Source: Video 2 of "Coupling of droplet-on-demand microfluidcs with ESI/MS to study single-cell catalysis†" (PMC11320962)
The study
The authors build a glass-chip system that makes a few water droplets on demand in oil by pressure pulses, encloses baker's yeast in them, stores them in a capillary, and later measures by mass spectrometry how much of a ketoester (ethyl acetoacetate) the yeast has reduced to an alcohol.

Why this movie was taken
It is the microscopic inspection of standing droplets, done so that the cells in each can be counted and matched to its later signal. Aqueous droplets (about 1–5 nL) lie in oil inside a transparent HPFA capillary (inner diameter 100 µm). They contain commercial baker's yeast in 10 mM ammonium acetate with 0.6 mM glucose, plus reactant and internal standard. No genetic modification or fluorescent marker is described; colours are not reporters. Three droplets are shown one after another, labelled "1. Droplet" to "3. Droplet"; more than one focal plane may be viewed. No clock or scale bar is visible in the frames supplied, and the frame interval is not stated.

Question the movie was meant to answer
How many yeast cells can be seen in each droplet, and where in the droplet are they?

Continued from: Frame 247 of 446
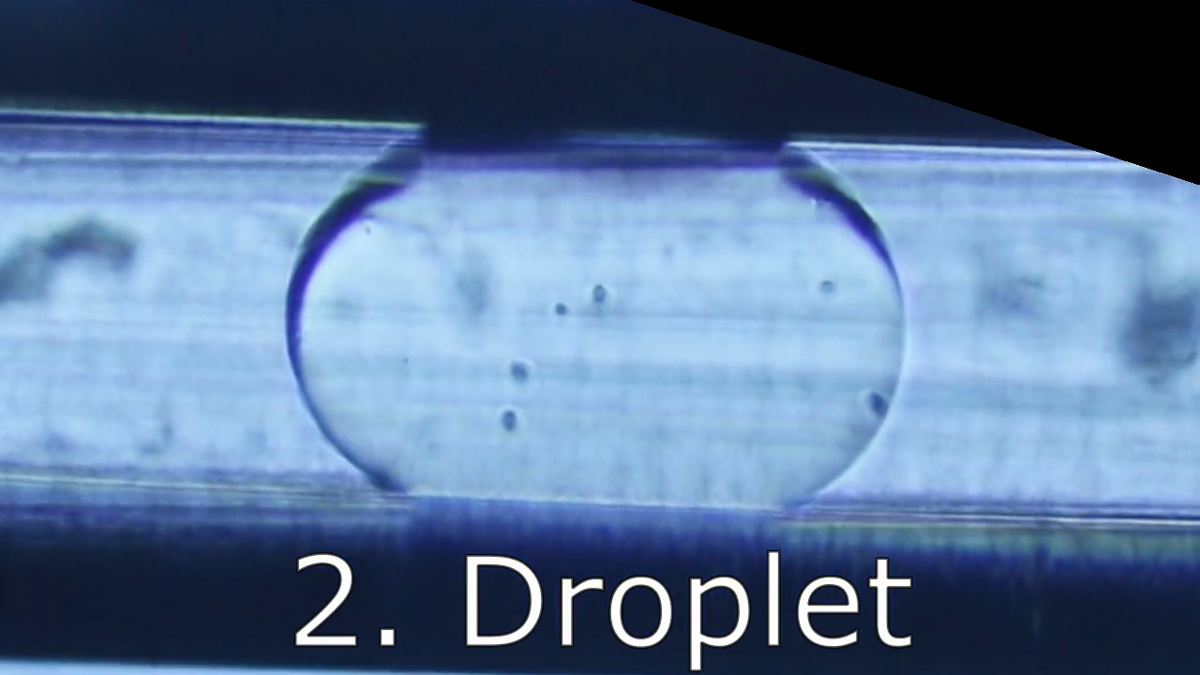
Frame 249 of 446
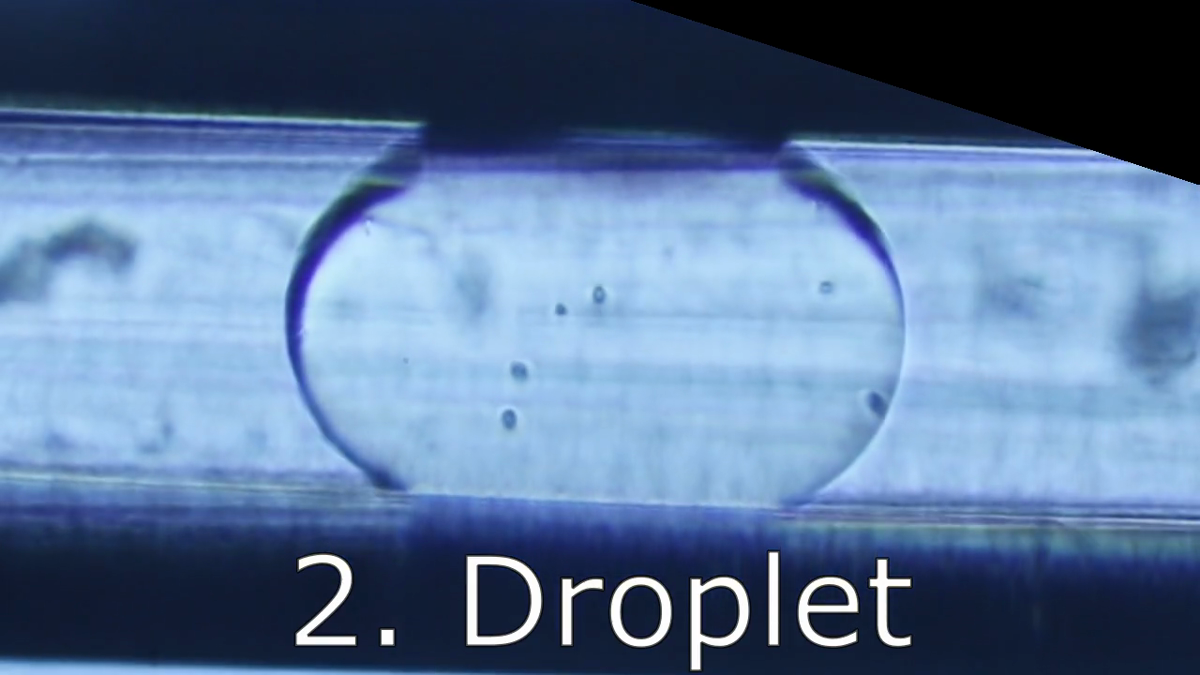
The yeast in droplet 2 do not visibly move or change over these two frames. All six compact bodies keep their spacing to within about 1 µm, and the oil boundary stays intact, so the provisional count remains about seven, including the cell that has faded from focus.

The larger near-axis body and the one in the right cap become slightly paler in the centre with a clearer dark rim. A refractile yeast cell bends light much like a tiny lens, so a small focal step can produce this look. The droplet's lower edge also rises slightly, which fits refocusing rather than a change in the cells. The pale centre should not be read as a vacuole or a sign of viability.

The smaller near-axis body stays compact and dark. It could be a small cell or debris, and this brief interval cannot decide between them or reveal catalysis.

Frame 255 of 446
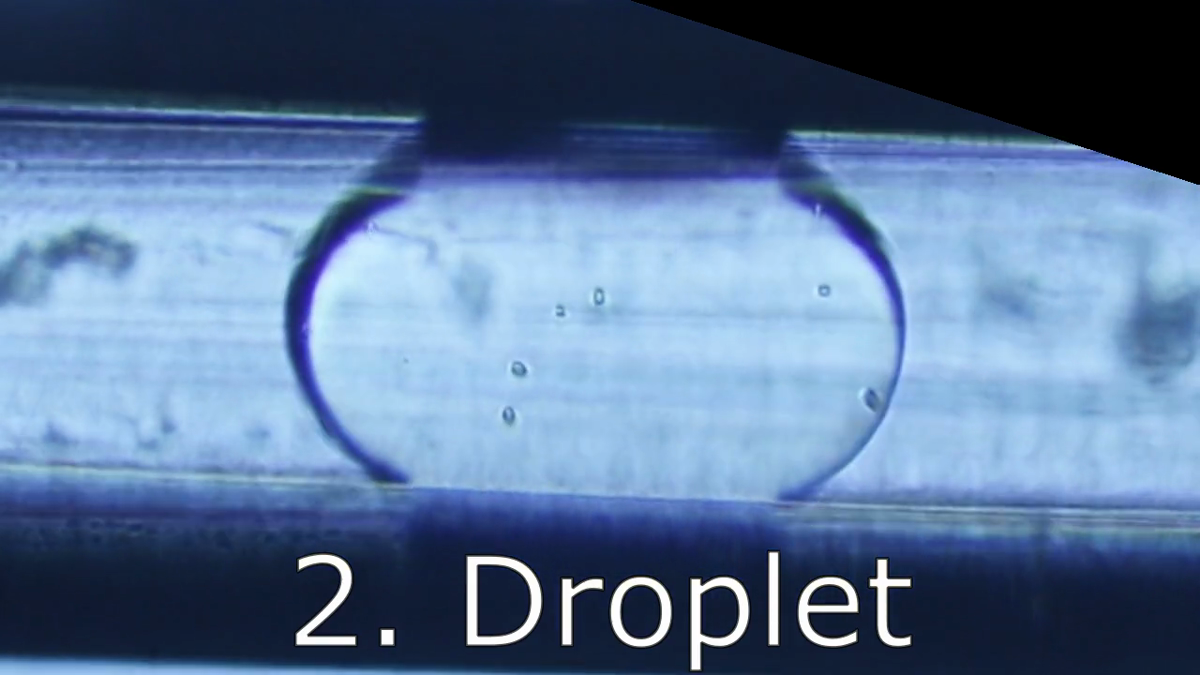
The yeast in droplet 2 remain stationary while the focal plane moves steadily a little further. All six bodies now show pale centres with crisper dark rims, faintest in the one beside the right interface, and they draw up to about 1 µm toward the capillary axis as the droplet's edges shift inward, so refraction still explains the motion.

The smaller near-axis body now develops a pale centre too. That makes a small, refractile yeast cell, perhaps a daughter, likelier than opaque debris, though it does not rule debris out. No body shows a clear bud.

The larger near-axis and right-cap bodies turn pale first, while the smaller near-axis body, the two lower bodies and the one beside the right interface lag behind. Cells resting on the curved floor of the droplet would lie at such staggered depths, so settling is plausible here, but lensing by the capillary could produce similar differences. The provisional count stays at about seven, including the faded body.

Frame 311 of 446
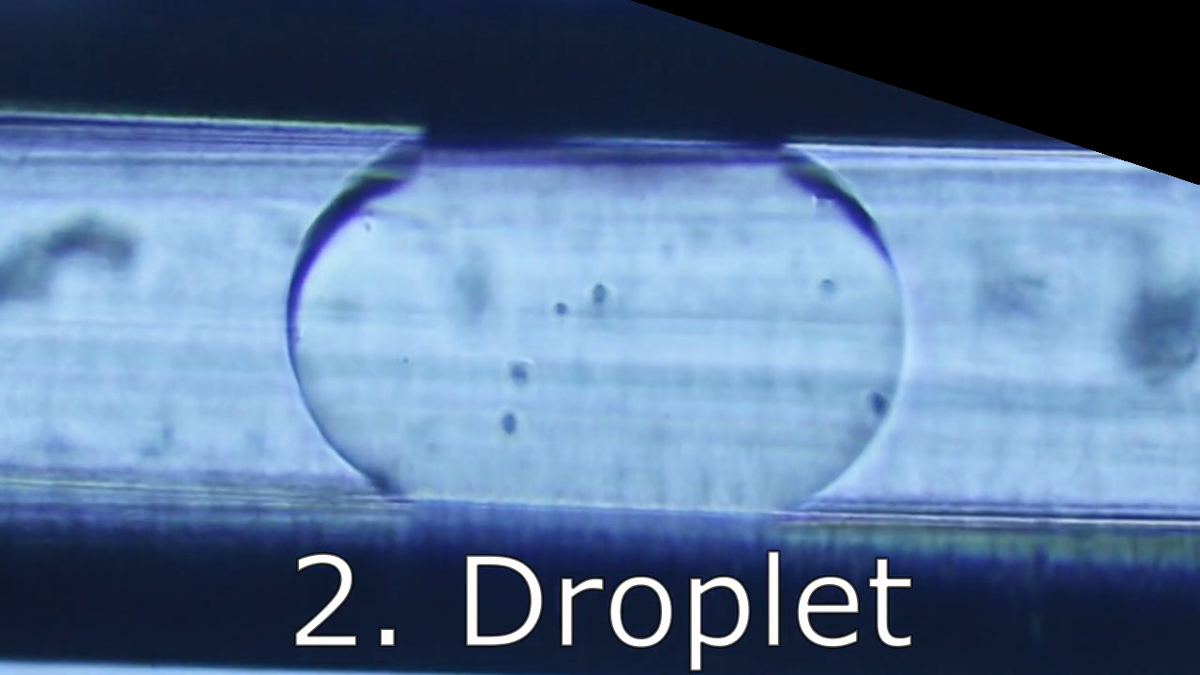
The yeast in droplet 2 stay put while the focal plane moves on a little, pauses, then returns, fastest midway through the return and slowing to a stop. All six bodies become compact and bright-centred, then dark and broader again. This reversal shows an optical change, not a response of the cells. The body beside the right interface brightens last and is among the first to darken, so the staggered focus repeats. This fits fixed depths, with settling on a curved floor possible but unproven.

At their clearest, the larger bodies are plain ovals about 3–5 µm long without visible buds. The smaller near-axis body also shows a clear bright centre, strengthening the case for a small yeast cell. On the return, the lower bodies shift about 2–4 µm toward the lower wall as the droplet's outline widens, consistent with refraction.

The large blur sharpens into an angular patch over 10 µm wide, together with a wall streak, so it is probably a wall mark or debris. A faint spot returns above the axis and may be the faded candidate; the count remains six clear bodies plus one uncertain.

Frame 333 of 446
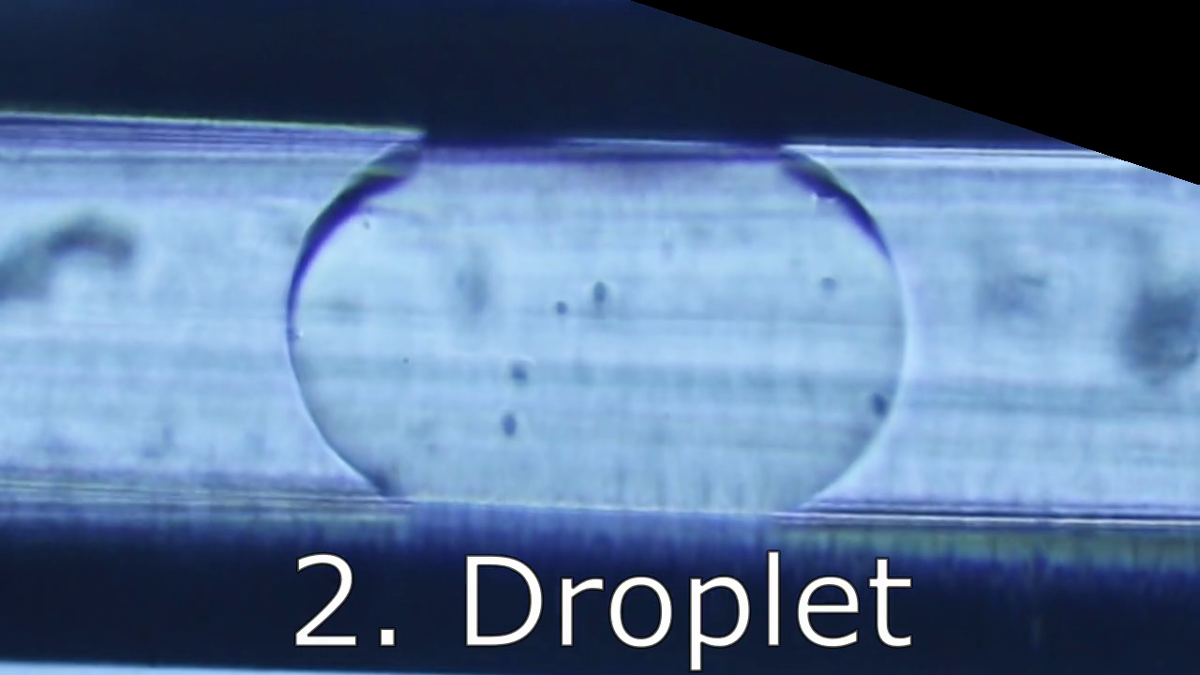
The yeast in droplet 2 do not visibly move or change over these 22 frames. All six bodies hold their positions to within about 1 µm, and the slight softening of the right-cap body and the lower pair fits a very small focus drift. No bud appears, and the two near-axis bodies stay about 11 µm apart, so the count remains six clear bodies plus one uncertain.

The intact oil boundary matters here because the cells share a closed supply. At 0.6 mM, a 1 nL droplet starts with only about 0.6 pmol of glucose, or under 0.1 pmol per cell for six or seven cells. Rapidly fermenting yeast in other cultures could use that within about an hour, though these cells may be slower. A crowded droplet could therefore lose its support for NADPH regeneration sooner, so product need not rise strictly in proportion to cell number. These frames cannot show that metabolism.

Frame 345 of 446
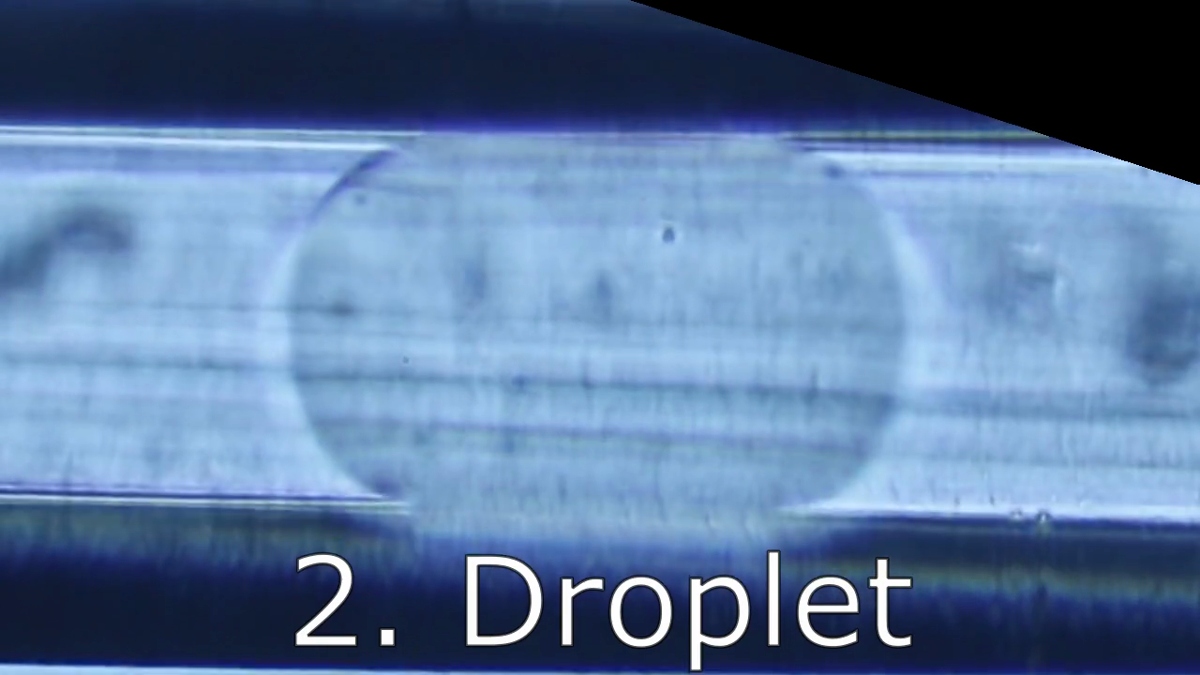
The yeast in droplet 2 stay put while the focal plane moves to another depth, exchanging the six clear bodies for the previously uncertain one above the axis. It emerges from a faint spot in the same place, first bright-centred and elongated, then compact, dark and about 4 µm across. This is probably one stationary yeast cell; its changing outline supports the view that its earlier elongation was optical rather than a bud.

The smaller near-axis body is lost before its larger neighbour. The lower pair shifts 2–5 µm toward the lower wall while the returning cell rises about 3 µm. These opposite shifts again favour refraction over sinking.

The cell sharpens alongside wall streaks, so it may lie nearer a different wall from the six, although a wall mark remains possible. The two uncounted specks in the upper caps also darken and shift upward. They could be small cells at the interface or debris, so the count becomes about seven, perhaps up to nine.

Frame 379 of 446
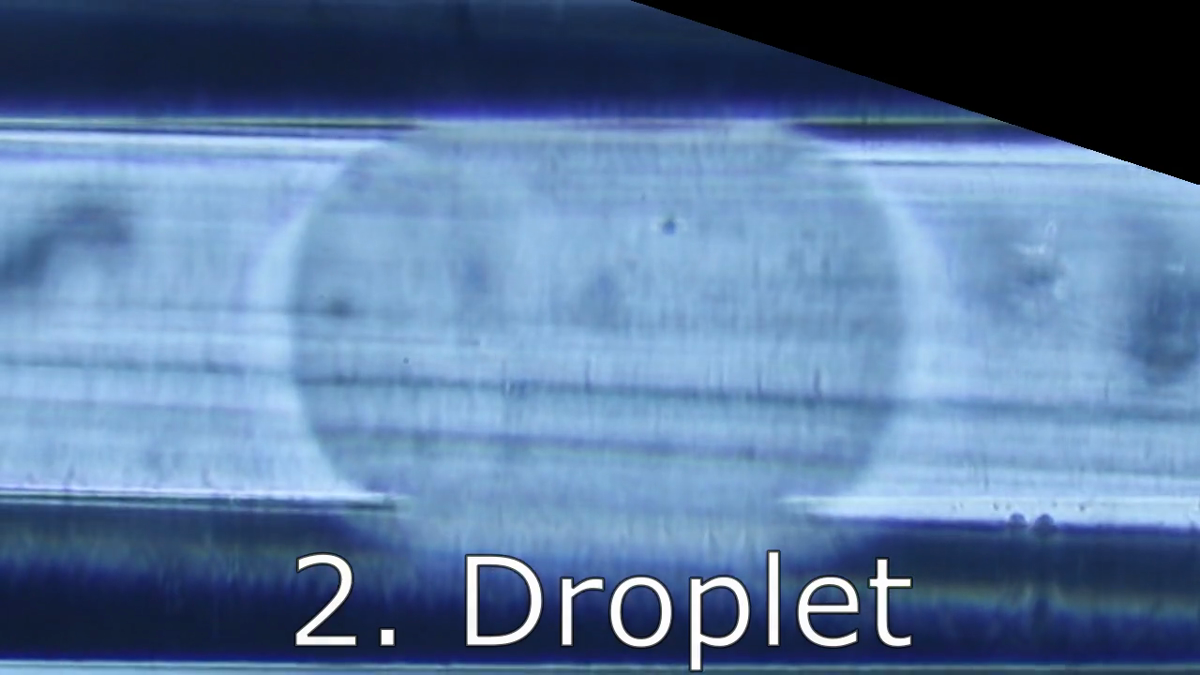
The yeast in droplet 2 remain in place while the focal plane moves further toward the scratched wall, in an early step, a pause and a smaller late step. The cell above the axis stays compact and dark, about 4 µm across, with any trace of a paler centre gone. It rises about 2 µm as the capillary's upper edge rises about 4 µm, so refraction again explains the shift better than movement.

The two specks in the upper caps fade early, along with the dark rim of the oil boundary, while scratches sharpen. That makes wall marks less likely for these specks and fits small cells or debris held at the interface.

The cell above the axis stays visible among the sharpening scratches, so it is either close to that wall or a mark on it. Two dots outside the droplet also lose their bright centres, so this optical change cannot identify yeast. The count remains about seven, perhaps nine.

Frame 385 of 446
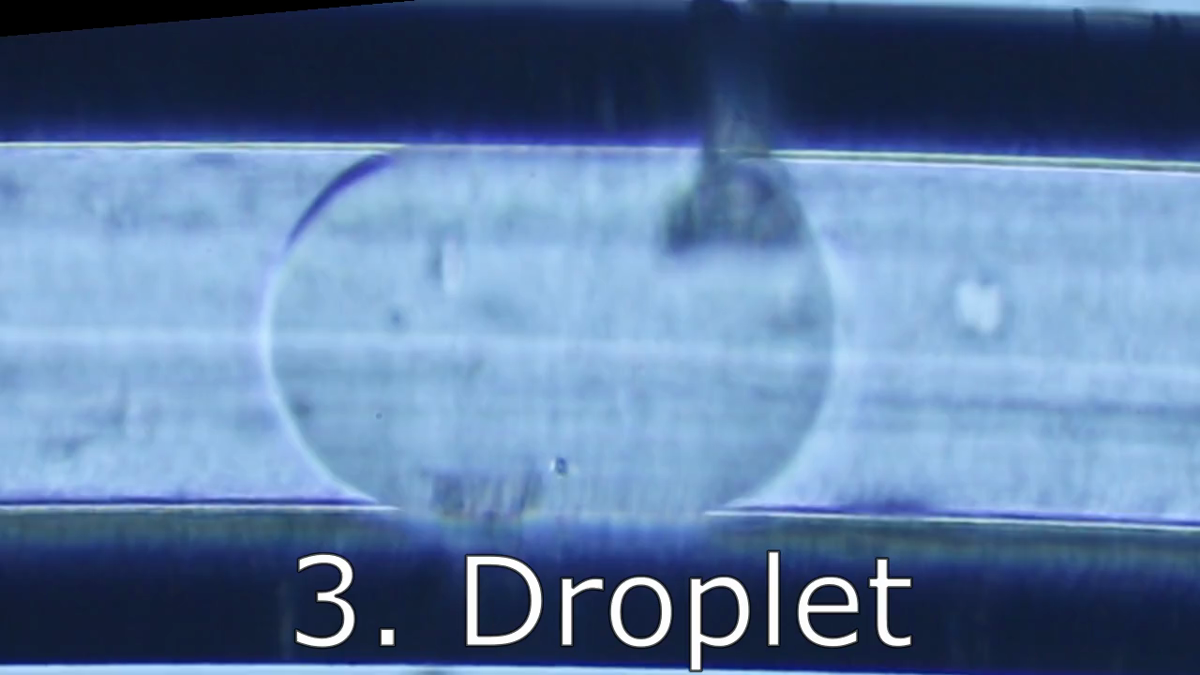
The movie has cut to droplet 3, a separate vessel with its own yeast. Droplet 2's cells showed no change before the cut, leaving its count at about seven, perhaps nine. The third droplet is about 155 µm long, again close to 1 nL, with its oil boundary intact, so its cells share a similar volume and reactant supply.

Far fewer convincing yeast are visible in this first plane. One sharply focused, refractile body about 4–5 µm across near the lower wall is the best candidate. A fainter spot left of centre and another beside the left interface could be cells at other depths. If later planes confirm a low count, random encapsulation would explain it, and less total product would be expected if activity per cell is similar.

The large granular patch in the upper right is about 35 µm wide and continues beyond the bore, so it is probably dirt or damage on the capillary rather than a yeast clump. It and a lower patch could hide cells, making this count only a minimum.

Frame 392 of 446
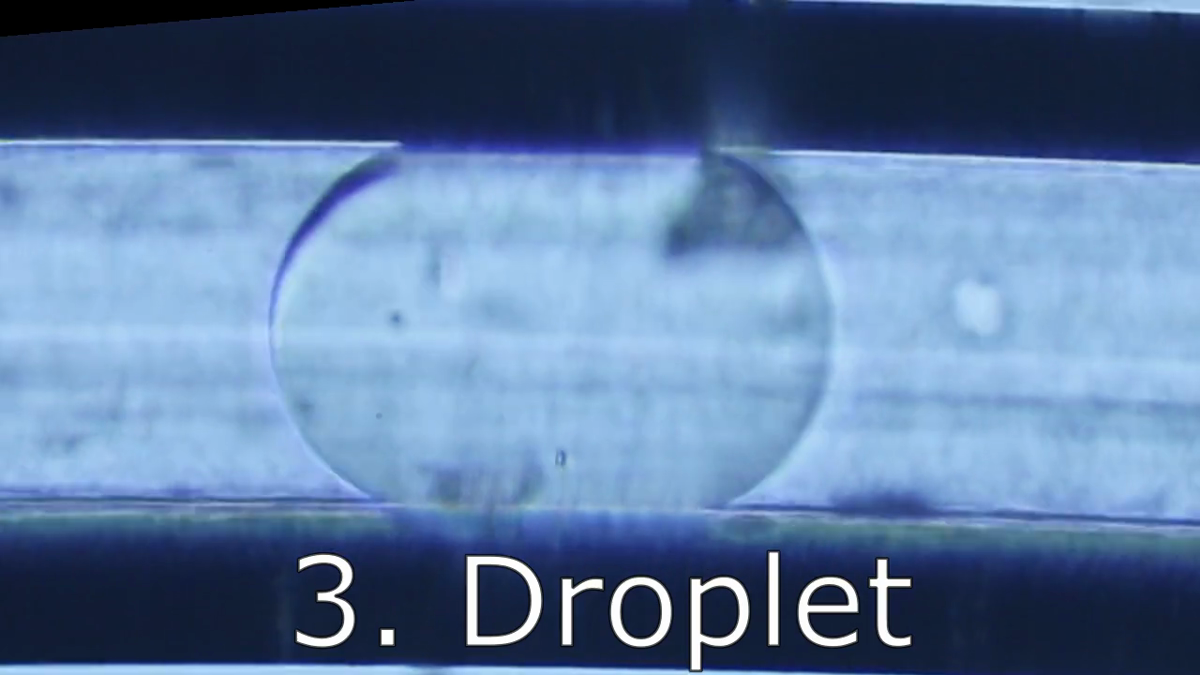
The yeast in droplet 3 stay put while the focal plane moves into the droplet, slowly at first and then in two larger steps near the end, bringing a second candidate into view. The faint spot left of centre becomes a compact dark body about 3 µm across without changing position, so it is probably a stationary small yeast cell at another depth, though debris is possible.

The body near the lower wall changes to a narrow, bright-centred oval, roughly 2–3 by 4–5 µm, and rises about 2 µm. The droplet's lower edge rises similarly while its upper edge moves inward, so refraction again explains the shift, and the elongation should not be read as budding.

The granular patches and a pale mark soften as the oil boundary and left-of-centre body sharpen, which favours that body lying inside the droplet. The spot beside the left interface remains unresolved, giving two good candidates plus one uncertain, still a minimum.

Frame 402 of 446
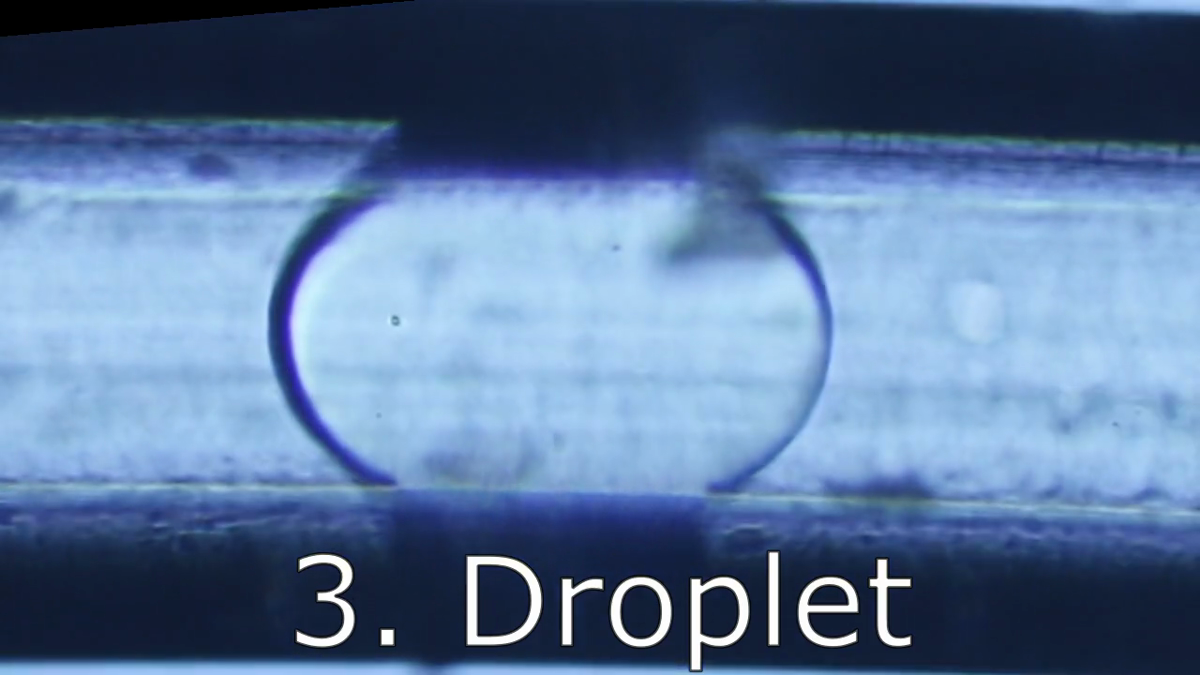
The yeast in droplet 3 appear to stay put while the focal plane moves deeper at a fairly steady pace, trading one candidate for another. The body left of centre hardly shifts and develops a pale centre with a crisp dark rim. At about 3 µm across, it now looks more like a small refractile yeast cell than opaque debris, although a pale centre alone cannot prove that.

The oval near the lower wall fades almost completely, and it rises about 5 µm on the way, as the droplet's lower edge does. A dark speck about 2–3 µm long emerges above the axis late in the interval and shifts about 2 µm downward. These opposite movements toward the axis again fit refraction rather than sinking.

The speck is small for yeast and could be a daughter cell or debris. The spot beside the left interface disappears without ever sharpening, near the thickening dark rim of the oil boundary. The count is therefore two good candidates plus two uncertain, still a minimum.

